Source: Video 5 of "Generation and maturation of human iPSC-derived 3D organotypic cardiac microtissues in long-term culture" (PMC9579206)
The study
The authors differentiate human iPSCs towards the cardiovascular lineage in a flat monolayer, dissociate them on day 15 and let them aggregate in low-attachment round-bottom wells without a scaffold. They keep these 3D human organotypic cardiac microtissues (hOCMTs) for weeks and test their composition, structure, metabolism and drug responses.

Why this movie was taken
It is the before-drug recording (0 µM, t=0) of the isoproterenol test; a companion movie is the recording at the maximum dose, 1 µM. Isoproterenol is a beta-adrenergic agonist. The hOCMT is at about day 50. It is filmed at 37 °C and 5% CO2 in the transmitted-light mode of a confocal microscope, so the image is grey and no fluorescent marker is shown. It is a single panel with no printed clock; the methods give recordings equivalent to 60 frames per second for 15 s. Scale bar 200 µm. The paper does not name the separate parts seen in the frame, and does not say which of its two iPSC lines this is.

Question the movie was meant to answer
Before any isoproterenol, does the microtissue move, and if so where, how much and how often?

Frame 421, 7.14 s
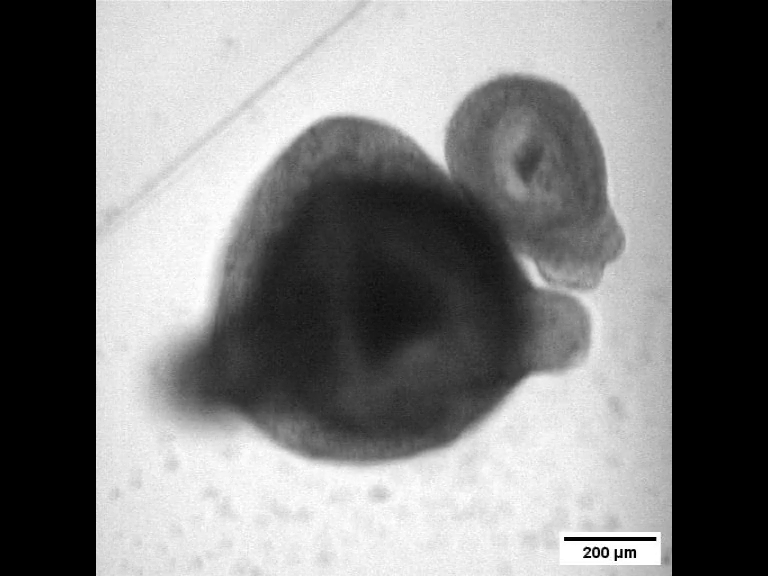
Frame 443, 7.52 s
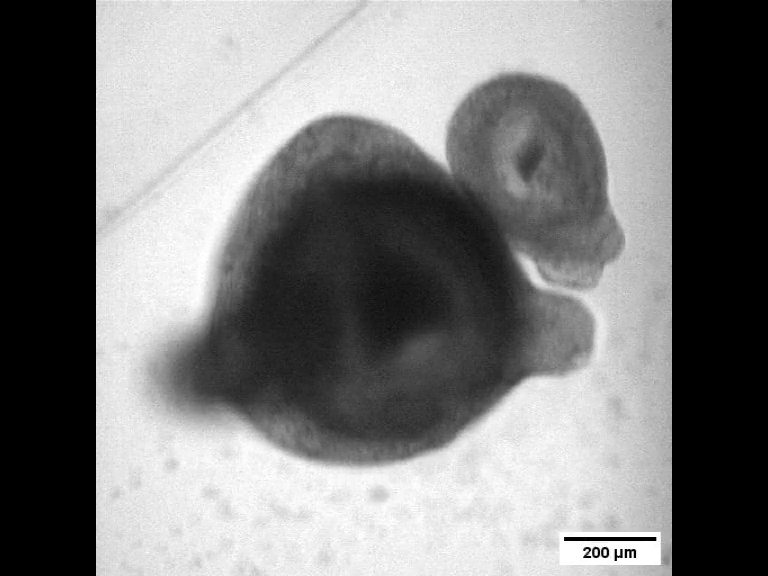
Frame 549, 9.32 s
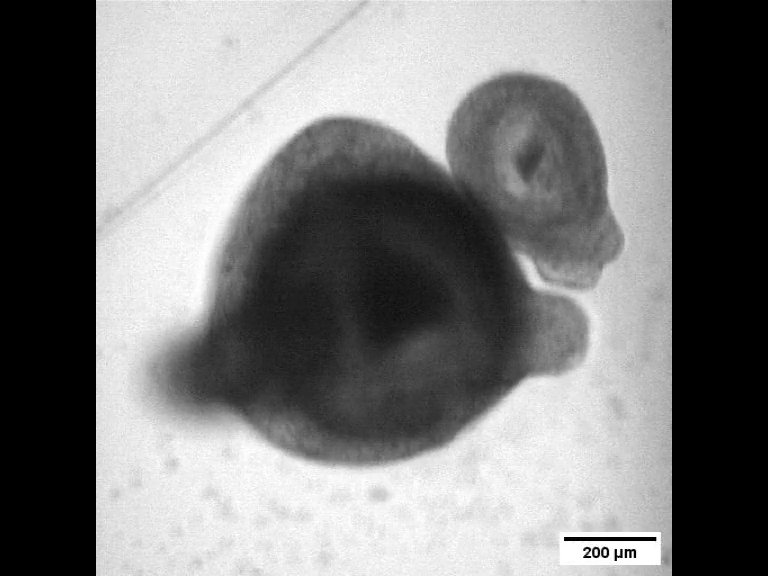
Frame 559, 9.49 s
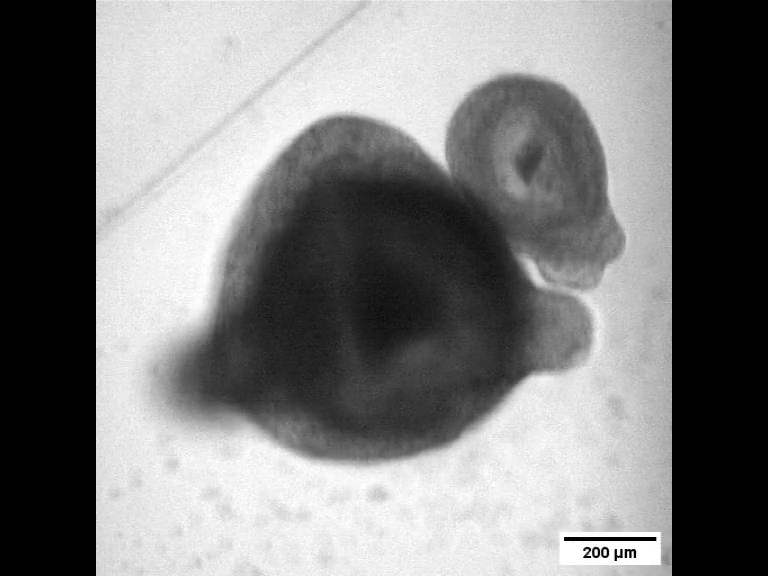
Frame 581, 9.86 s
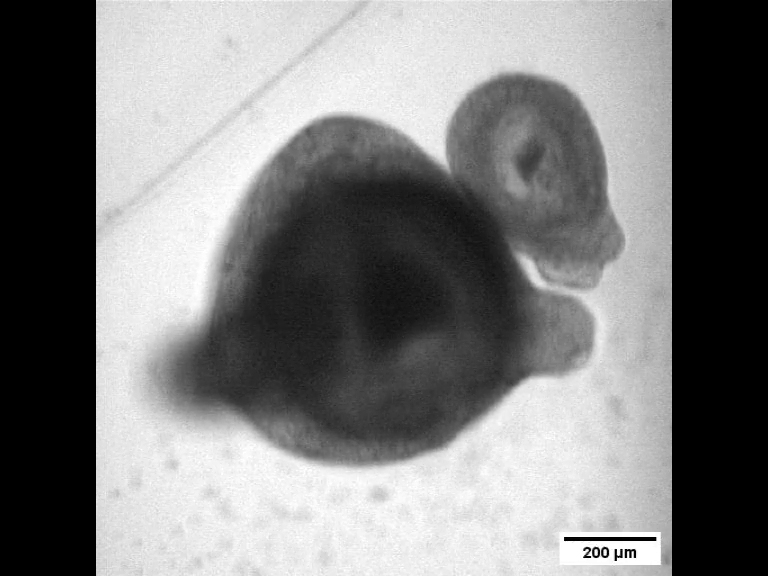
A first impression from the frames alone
The projection swings sideways and slightly outward before it draws in, so its beat traces a loop. Seen: at 9.32 and 13.81 s the projection has moved 5-6 µm toward the lower margin and 3-4 µm outward while the flank is still, then it reverses and draws in about 15 µm by 9.49 and 13.98 s. Established: in dyssynchronous hearts, late regions are stretched by early ones. Inference: late muscle is pre-stretched by early muscle, which wastes work but could also load or trigger it mechanically. Alternatives are early contraction of the projection's own lower side, or tilt of an out-of-focus part that only appears as in-plane motion.

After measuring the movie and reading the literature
Heart microtissue's projection moves out before in
In all seven beats filmed of one lab-grown heart microtissue, a blurred projection moves about 7 µm outward as the opposite side contracts, swings about 13 µm sideways and is then drawn in, but we could not show that the projection's own muscle is stretched or contracts late.

The tests that the mechanism needs came out against it or could not be run. The interpretation requires that the projection be stretched, then contract late. Along its length, strain was -0.000±0.013 at the outward peak and -0.010±0.021 at full draw-in over seven beats. Its inward shift during contraction equals that of the whole body (9.2 µm each), and its root moves in further than its middle. So neither stretch of the projection as a whole nor shortening of its own is resolved. Calcium, pacing and refocusing are not available.

The motion itself is real. In 7 of 7 beats the out-of-focus projection first moves outward (6.4-7.5 µm), swings about 13 µm towards the lower margin and is then drawn 9 µm inside its rest position. The reader's values at frames 549, 559, 813 and 823 hold. Two details change: outward motion is faster than the sideways swing, and the flank is 'still' only in the inward direction, since the top margin is already contracting. Blur, stage motion and rigid rocking do not explain the outward step.

What starts it is less clear. The lobe contracts first, and the top margin and the outward step follow within one sampled frame. Upper and central interior texture moves the same way in 7 of 7 beats. Yet the zone between that texture and the projection hardly moves left (0 of 7 and 3 of 7 beats in two windows), so a continuous shove is not seen. The root shows a formal 4% lengthening, but overlapping layers make it uncertain. I favour passive motion, pushed or levered out and then carried in, at about 50%; out-of-plane tilt takes 25% and pre-stretched late muscle 15%. The reporter-line images in Fig. 1B, where troponin-GFP occupies only part of the late tissue, make a muscle-poor projection plausible.

It did not repeat elsewhere: 0 of 4 other beating movies and 0 of 1 arrested movie, one of these negatives being weak. The same tissue in isoproterenol lacks the outward step, but it had been turned, so this is not a drug effect.

The source plots only whole-frame amplitude and beat rates. Pre-stretch of late regions is textbook in dyssynchronous hearts; the nearest paper opened is PMC4512705. What remains new is small: a reproducible looping projection in one tissue, in one pose, with its cause untested.

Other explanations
1. Out-of-plane tilt or swing of the out-of-focus projection, seen as in-plane motion; about 25%. For: out of focus; outward motion does not join up with the interior in plane; pattern gone once the tissue was turned. Against: all brightness levels of its edge shift together, which excludes simple blur but not tilt.

2. First reader's idea, late muscle pre-stretched by early muscle; about 15%. For: other regions start first; root gradient of about 4%. Against: no resolved stretch or shortening; carriage explains the draw-in. Stretch triggering is not shown: in isoproterenol the projection draws in without an outward step in the mean of 12 beats, with a pose caveat.

3. Early contraction of its own lower side; about 8%. For: motion begins with the lobe. Against: lower side moves outward (12-17 µm) and width does not shrink.

4. Rocking or stage motion; about 2%. Rigid fit gives the wrong direction and debris is nearly still.

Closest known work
Nearest opened: PMC4512705 (passages). Canine pacing, a patient with left bundle branch block and simulations show early regions shortening and late regions pre-stretched, then shortening strongly. Same: part of the tissue goes out before in. Different: measured activation and strain in a pressurised ventricle; here neither stretch nor late shortening was resolved.

PMC9201723 (opened, passages): late lateral wall passively stretches as the septum shortens. Dog hearts.

PMC8828044 (opened, passages): human engineered heart tissue paced from one end, calcium crossing 8 mm in about 50 ms; says some dyssynchrony is likely in spontaneous beating. Strip between posts; no outward motion found in what I read.

PMC6895104 (opened, passages): displacement, strain sign and contraction origins mapped in beating cardiomyocyte cultures; no late projection found in what I read.

PMC7033479 (not opened; abstract opening): video motion analysis of cardiac spheroids.

Left as new: only a reproducible looping projection in one free-floating cardiac microtissue, mechanism open.

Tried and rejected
Pre-stretched late muscle as the leading reading, at 65% in my first draft: lowered after per-beat strain and the transect and the carriage match.
The first draft's '+2-3% expansion' came from smoothed flow. Affine tracking gives 0.0% along and +1.3±0.7% across at 45 ms, and the across value persists through the draw-in (+2.4±0.8% at 230 ms), so it is not a marker of a push.
The first draft's interior figures (10 left, 15.5 down) were peaks over the whole beat; at 45 ms that window moves about 7 and 7 µm.
Defocus alone, rigid motion and stage motion: rejected.
A drug effect: not accepted, as the tissue was turned and reversal at about 47 ms before drug is close to the 10% inward time of 35 ms in drug.
The scratch window overlaps the flank and was not used. Tracking of the isoproterenol movie failed once and was rerun.

